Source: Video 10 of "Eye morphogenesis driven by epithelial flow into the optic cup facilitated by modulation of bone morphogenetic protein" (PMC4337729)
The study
The authors film the change from optic vesicle to optic cup in living zebrafish embryos, and test what BMP signalling does in it by expressing BMP4 throughout the eye.

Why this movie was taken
It follows the optic fissure, a gap at the ventral pole of the forming eye, and its nasal and temporal margins in a living rx2::BMP4 embryo, in which the rx2 promoter drives BMP4 in the whole eye. Green is membrane-bound GFP under the same promoter (rx2::GFPcaax), marking retinal stem and progenitor cells. These lines also carry a GFP marker in the heart (cmlc2::GFP). The embryo is anaesthetised and embedded in agarose. One view of the proximal level of the eye from a 4D recording; orientation probably lateral (the caption cites Figure 5E, apparently meaning 6E). Imaging starts at 21.5 h post fertilisation, one frame every 10 min. No control in this movie; no scale bar given.

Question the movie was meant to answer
How do the optic fissure and its two margins change over time when BMP4 is expressed throughout the eye?

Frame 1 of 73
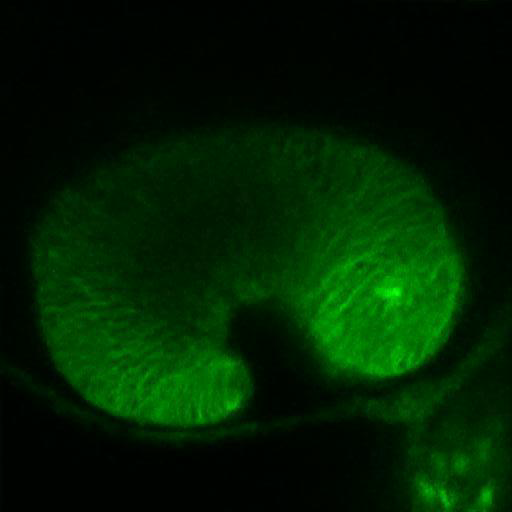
The eye is changing from vesicle to cup: a neuroepithelium of retinal progenitors has bent into a horseshoe, leaving the optic fissure open at its ventral pole. In normal zebrafish eyes, cells from the lens-averted layer flow around the distal rim and through the fissure into the neural retina. The fissure margins are therefore entry routes for tissue, and they later appose and fuse once vessels and retinal axons have a passage. BMP has to be held in check locally in other contexts of eye patterning, so this embryo asks whether BMP4 made throughout the eye disturbs that flow and keeps the margins from forming properly.

At 21.5 h the fissure is a wide gap between two unequal margins. GFPcaax outlines thin, elongated cells spanning the epithelium, so its pseudostratified architecture appears intact despite the BMP4. One margin ends in a slim, rounded lip; the other, nearer the bright patches outside the eye (probably the cmlc2 heart marker), is a bulky, rounded mass with membranes running obliquely. That mass may be tissue that has not yet moved into the cup, or simply a thicker part of the eye cut at this level. One frame without a control cannot separate BMP4's effect from normal immaturity.

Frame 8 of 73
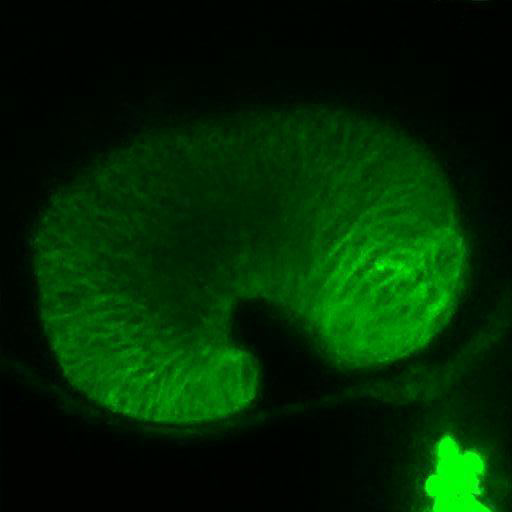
The fissure does not narrow over these 70 min. The slim lip and the bulky margin stay about as far apart, so neither is advancing to meet the other. The epithelium itself is rearranging: the slim lip has become rounder, with cell outlines fanning around its tip, as expected where cells bend around a margin.

In the bulky margin, the compact membrane-rich spot gradually spreads into a thin, arched streak, and the neighbouring cells now curve around it. The streak may be a stretch of apical membrane where two epithelial layers face each other, which would fit tissue folded here and still outside the cup, but cells tilting through this optical plane could look similar. No clear flow of cells through the fissure is visible.

Outside the eye, rounded cells brighten steeply, probably cardiomyocytes accumulating the cmlc2 reporter and shifting into view as the heart forms. This is separate from the eye's response to BMP4.

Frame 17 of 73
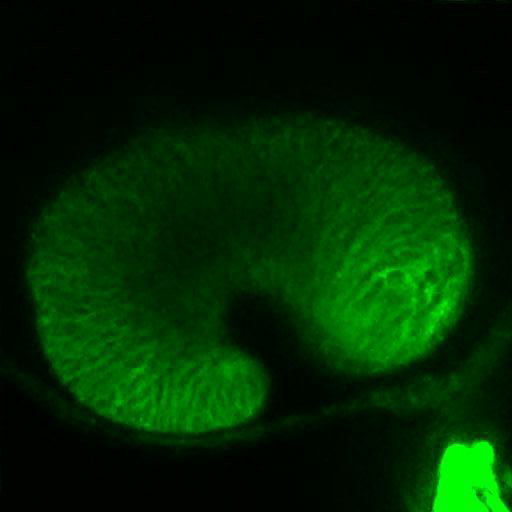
The fissure stays open, but its two margins behave differently. The slim margin keeps its thickness over these 90 min, while its lip becomes a broad, blunt end with cells arrayed side by side and its tip creeps slightly into the gap. Cells could be entering it around the rim, or progenitors already there could be dividing or rearranging along its length; this single plane cannot show which. The bulky margin keeps its size and rounded shape, so its tissue shows no sign of being drawn through the fissure.

Inside that mass the membrane-rich streak breaks up, and a rounded cell outline now sits against a thin arch in the same place. Retinal progenitors round up at the apical surface to divide, so this is probably a mitotic cell, which modestly supports an apical face folded inside the mass. No division is seen.

The presumed heart tissue changes shape irregularly and opens a hollow for a time, consistent with tube formation or early beating sampled too sparsely to follow.

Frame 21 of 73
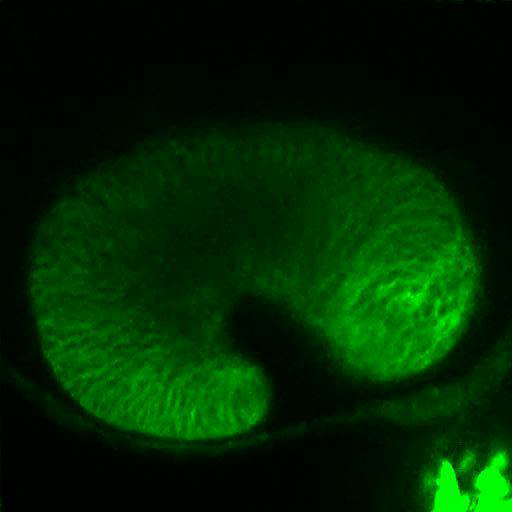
The fissure remains open over these 40 min and, if anything, widens: the slim margin holds its position while the fissure-facing flank of the bulky margin draws back slightly. A small tilt or drift of the eye could produce a shift this size, but neither margin advances toward the other.

Within the bulky margin the progenitors keep rearranging. The oblique membranes give way to curved arcs and a mesh of small outlines around a persistent membrane-rich centre, so more cells are probably being cut end-on. The rounded outline in the interior is lost, and others appear briefly near the mass's outer edge. If those are mitotic cells, they would suggest an apical surface there too, which weakens the earlier case for an inner apical fold; cross-cut cells could look the same.

The presumed heart switches between single-peaked and two-lobed outlines and returns to nearly the same shape, which favours beating, known to start around 24 h, over progressive tube formation.

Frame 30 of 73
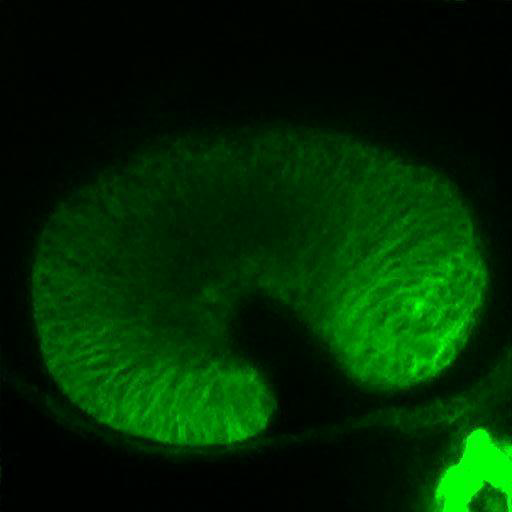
The fissure stays open for another 90 min, and the bulky margin appears to reorganise in place rather than feed tissue into the cup. Its membranes now form nested arcs around the persistent membrane-rich centre, as if progenitors wrap around a fold or dome cut tangentially. The fissure-facing flank does not advance toward the slim margin, and the mass does not visibly shrink. The slim margin becomes slightly blunter as its elongated cells fan around the tip; the tip creeps forward a little more than the eye's far side shifts, but the gap keeps its width, so this is not evidence of closure.

At the bulky margin's outer edge, a distinct round cell appears after about an hour, and two adjacent rounded outlines lie there by the end. This fits mitotic rounding, possibly a division, at an outward-facing apical surface, but the cells cannot be followed and cross-cut cells would look similar. An inner apical fold therefore remains unproven.

The presumed heart again alternates between one and two peaks, supporting beating, while also extending toward the eye.

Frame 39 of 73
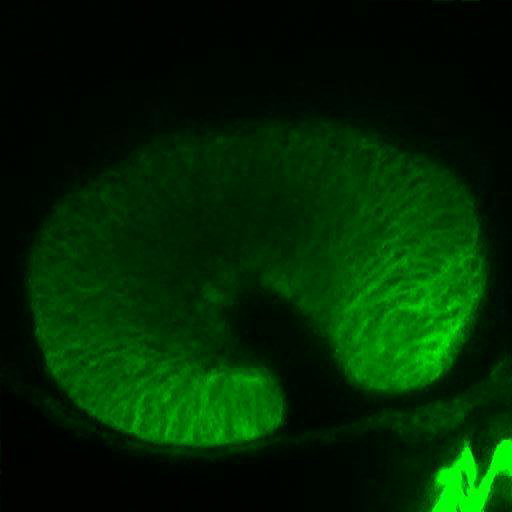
The bulky margin is still reorganising, and its progenitors now look less like a dome cut end-on and more like an epithelium cut along its cells. The membrane-rich centre disperses to a faint arc by the end, while much of the mesh of small outlines along the outer edge gives way to elongated, oblique cells reaching that surface. This further weakens the case for a lasting inner apical fold; cells may be realigning or tissue may be moving through this plane. A round outline appears briefly at the outer edge just before the end, again where an outward-facing apical surface would place a dividing cell. The margin's free end tapers slightly while its fissure-facing flank stays about where it was, and no stream enters the cup.

The slim margin lengthens modestly into the gap without the eye's far side moving with it, so growth or cell entry is more plausible than drift. This narrows the fissure by well under a tenth, and the two margins still do not meet.

The presumed heart keeps alternating between one and two peaks and ends farther from the eye, so its earlier extension was probably part of beating rather than steady growth.

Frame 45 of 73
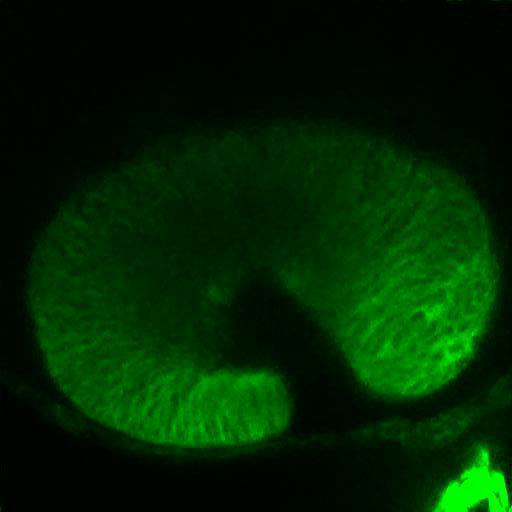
The fissure stays open for another hour while the eye enlarges along its long axis and the space deep to the fissure mouth opens out. The bulky margin shifts outward and its fissure-facing flank draws back, while the far side of the eye stays put. Above the slim margin, dim tissue gives way to cavity, so the space gains about a quarter in area in this plane; the cup could be deepening, or its interior could be moving into view. The slim margin extends a little, but this does not narrow the gap, so growth is not bringing the margins together.

Inside the bulky margin, the membrane-rich focus strengthens again. It first appears as a star of converging membranes, then as an arc beside small cell outlines, then as a compact spot. Several cell ends probably meet here, perhaps at a pocket of apical membrane, although membranes tilting through this plane could look similar. A mesh of outlines also returns along the outer edge, where a round, possibly mitotic cell appears briefly. The progenitors keep rearranging without visibly entering the cup.

The presumed heart holds two peaks for about 20 min before changing to one, which fits a slow shift in position as well as sparsely sampled beating.

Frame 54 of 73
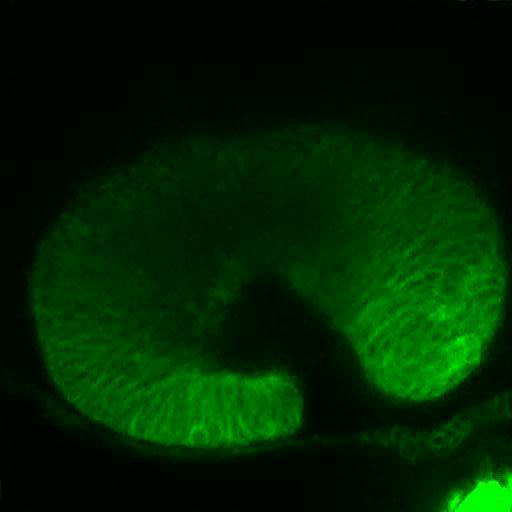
The fissure is still open after another 90 min, and its width does not change because its two sides move together. The slim margin lengthens and its tip advances, while the bulky margin's flank retreats outward by about the same amount as the eye elongates. Deeper in, the space continues to widen behind the slim margin, leaving that margin as a blunt, shelf-like lip of side-by-side cells.

The slim margin's outer surface holds round cell outlines at three different places in turn, each seen for only 10 to 20 min. The last sits there at the end among elongated neighbours. These are probably progenitors rounding up for mitosis at the apical face, so division could contribute to the lengthening, though no daughters are seen.

In the bulky margin, the membrane-rich focus changes from arcs to a small ring and then a compact spot, with cells still curved around it. A round outline also emerges at the outer edge, again favouring an outward-facing apical surface. The tissue keeps reorganising without visibly flowing through the fissure.

Between eye and heart, faint cells resolve into rounded membrane outlines; their identity is unclear. The presumed heart recedes from the eye, by drift or growth as well as beating.

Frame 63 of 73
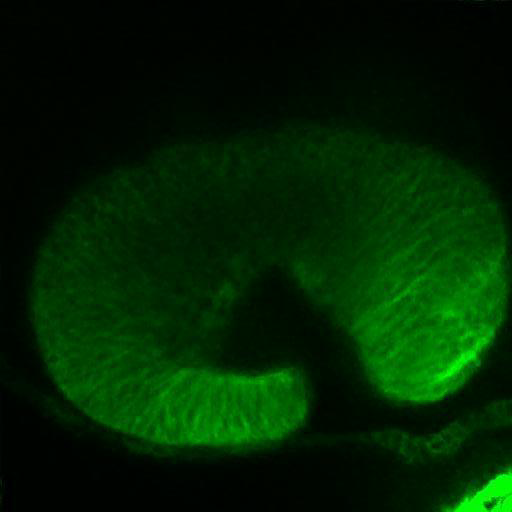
The bulky margin now appears to be organised into two layers. The membrane-rich patch near its outer edge elongates within about 10 min and then extends more gradually into a streak parallel to the surface, with a thin, dimmer rim outside it. This is probably an interface where the apical faces of a thick progenitor layer and a thin outer layer meet. If so, the earlier outward-facing apical surface would lie just beneath the edge, and the rim could be lens-averted tissue still outside the cup. Cells becoming pigment epithelium switch this rx2 reporter down (PMC7215994), which could explain the dimness. Membranes turning edge-on in this plane could also make a streak.

Deeper in, the membrane-rich focus fades but persists, while the neighbouring progenitors become more parallel. Nothing visibly streams through the fissure.

The slim margin's tip advances slightly and the gap narrows by less than a tenth, so the fissure stays open. Its latest round cell is lost within 10 min without visible daughters, leaving mitosis unconfirmed. The presumed heart keeps changing outline irregularly and shows a small hollow by the end, still consistent with beating.

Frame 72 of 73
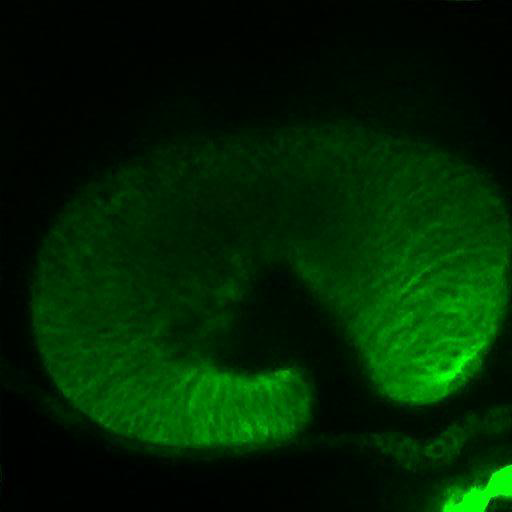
The fissure is still open at about 33 h, roughly two hours before the margins of a normal fissure begin to fuse (about 35 h, PMC7215994). The slim margin creeps slightly forward while the bulky margin's fissure-facing flank barely moves, so the gap hardly changes and the margins remain far from contact.

The two-layered arrangement in the bulky margin has now lasted nearly three hours. The membrane-rich streak keeps its length and place while becoming somewhat thicker, with the thin, dim rim still outside it, which favours a real tissue interface over a passing tilt of membranes. Inside it, the deeper focus fades and the progenitors realign into long arcs sweeping toward the streak. By the end, small rounded outlines with dark interiors sit against its inner side; these could be progenitors rounding up for mitosis at an apical face, or cells cut across.

No tissue visibly leaves this margin for the cup. Overall, this fits BMP4 holding progenitors outside the neural retina and so keeping the fissure open, but one plane without a control cannot prove stalled flow.

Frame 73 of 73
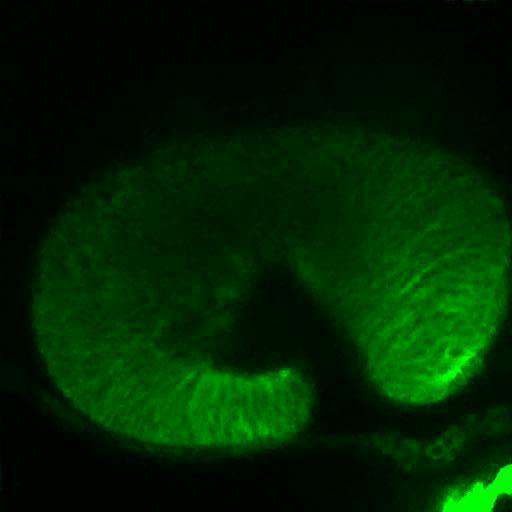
The fissure ends the recording open. Over this last 10 min neither margin advances measurably, so the eye reaches about 33.5 h with its two margins still apart and the bulky margin still large.

The bulky margin changes only locally. The membrane-rich streak holds its position, but of the dark-centred outlines against its inner side, one is lost and the other becomes a broader, angular space edged by membrane. Progenitors rounding for mitosis can change this quickly, but no daughters are seen, and cells shifting through the plane would look the same. Faint rounded outlines in the rim outside the streak suggest that it is a cellular layer, modestly supporting two apposed layers.

Between eye and heart, a single ring-shaped cell now has clearer neighbours, more likely cells shifting into focus than a division.

Across the movie, the bulky margin rearranges internally without visibly emptying into the cup. That fits BMP4 impairing the flow, though proof needs a control and tracking in depth.

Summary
In normal eye morphogenesis, lens-averted epithelium flows around the rim and over the ventral margin into the neural retina, and the fissure margins later meet, fusing from about 35 h (PMC7215994). In this rx2::BMP4 eye, GFPcaax shows an epithelium that keeps growing and rearranging from 21.5 to 33.5 h while its fissure stays open.

At 21.5 h a slim lip faces a bulky, rounded margin across a wide gap. By about 28 h the slim margin is longer and blunter at much the same thickness, with elongated progenitors side by side, and it keeps extending slowly. The bulky margin passes through oblique membranes, nested arcs and meshes around a membrane-rich focus. It then tapers, and its cells look more parallel. From about 30.5 h a membrane-rich streak lies beneath a thin outer rim, probably where two epithelial layers meet. The mouth narrows only modestly overall, because the bulky margin shifts outward as the slim one extends, while the space deeper in the fissure broadens, mainly between about 28 and 30.5 h. The presumed heart brightens early, changes outline irregularly, consistent with beating, and recedes from the eye after about 28.5 h.

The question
The fissure persists for all 12 h, and its margins never touch. The slim margin lengthens and squares off; the bulky margin tapers, shifts outward and reorganises without a visible stream into the cup. Frames 1, 39, 63 and 73 show this best.

The movie answers partly. It clearly shows how the fissure and margins look over time in this plane. It fits BMP4 holding tissue outside the neural retina, with the margins failing to form properly, but flow is not measured. The bulky margin's tapering could also reflect limited tissue movement. The study's companion lateral movies help: a control eye has margins touching or separated by a narrow slit from about 23 to 33 h, while an rx2::BMP4 eye keeps a wide opening. Both are cut through the lens, so they do not match this proximal plane, and each is a single eye. Without a matched control, tracking or later time points, this movie cannot separate blocked flow from delay, or show alone that BMP4 is the cause.

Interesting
1. The two margins behave differently despite eye-wide BMP4: one elongates as an ordered epithelium, while the other stays thick. In eyes with the same driver, the temporal flow is especially arrested and the optic stalk, which normally supplies the nasal margin, is also stuck (PMC6395882), so the bulky margin may be temporal. A tilted plane could contribute. The difference is clear; its cause is uncertain. Nasal and temporal markers with pSmad staining, compared in several embryos and reconstructed in 3D, would test this.

2. The streak under the bulky margin's rim lasts from about 30.5 h to the end, and dark-centred outlines appear against its inner side. It may be an apical interface, with lens-averted tissue retained outside; the rim may be dim because cells outside the neural retina switch the rx2 reporter down (PMC7215994). I am moderately confident of an interface, less so of its identity. Staining for ZO-1, aPKC and phospho-histone H3, plus pigment-epithelium and neural-retina markers, would test it.

3. As the deeper space opens, from about 28.5 h, the slim margin's cavity-facing surface becomes sharply outlined, perhaps as basal endfeet align. Confidence is low, since focus or a shift of the cup's interior into the plane could contribute. Laminin staining and live basal-membrane or actin reporters, with and without BMP4, would show whether basal organisation changes.

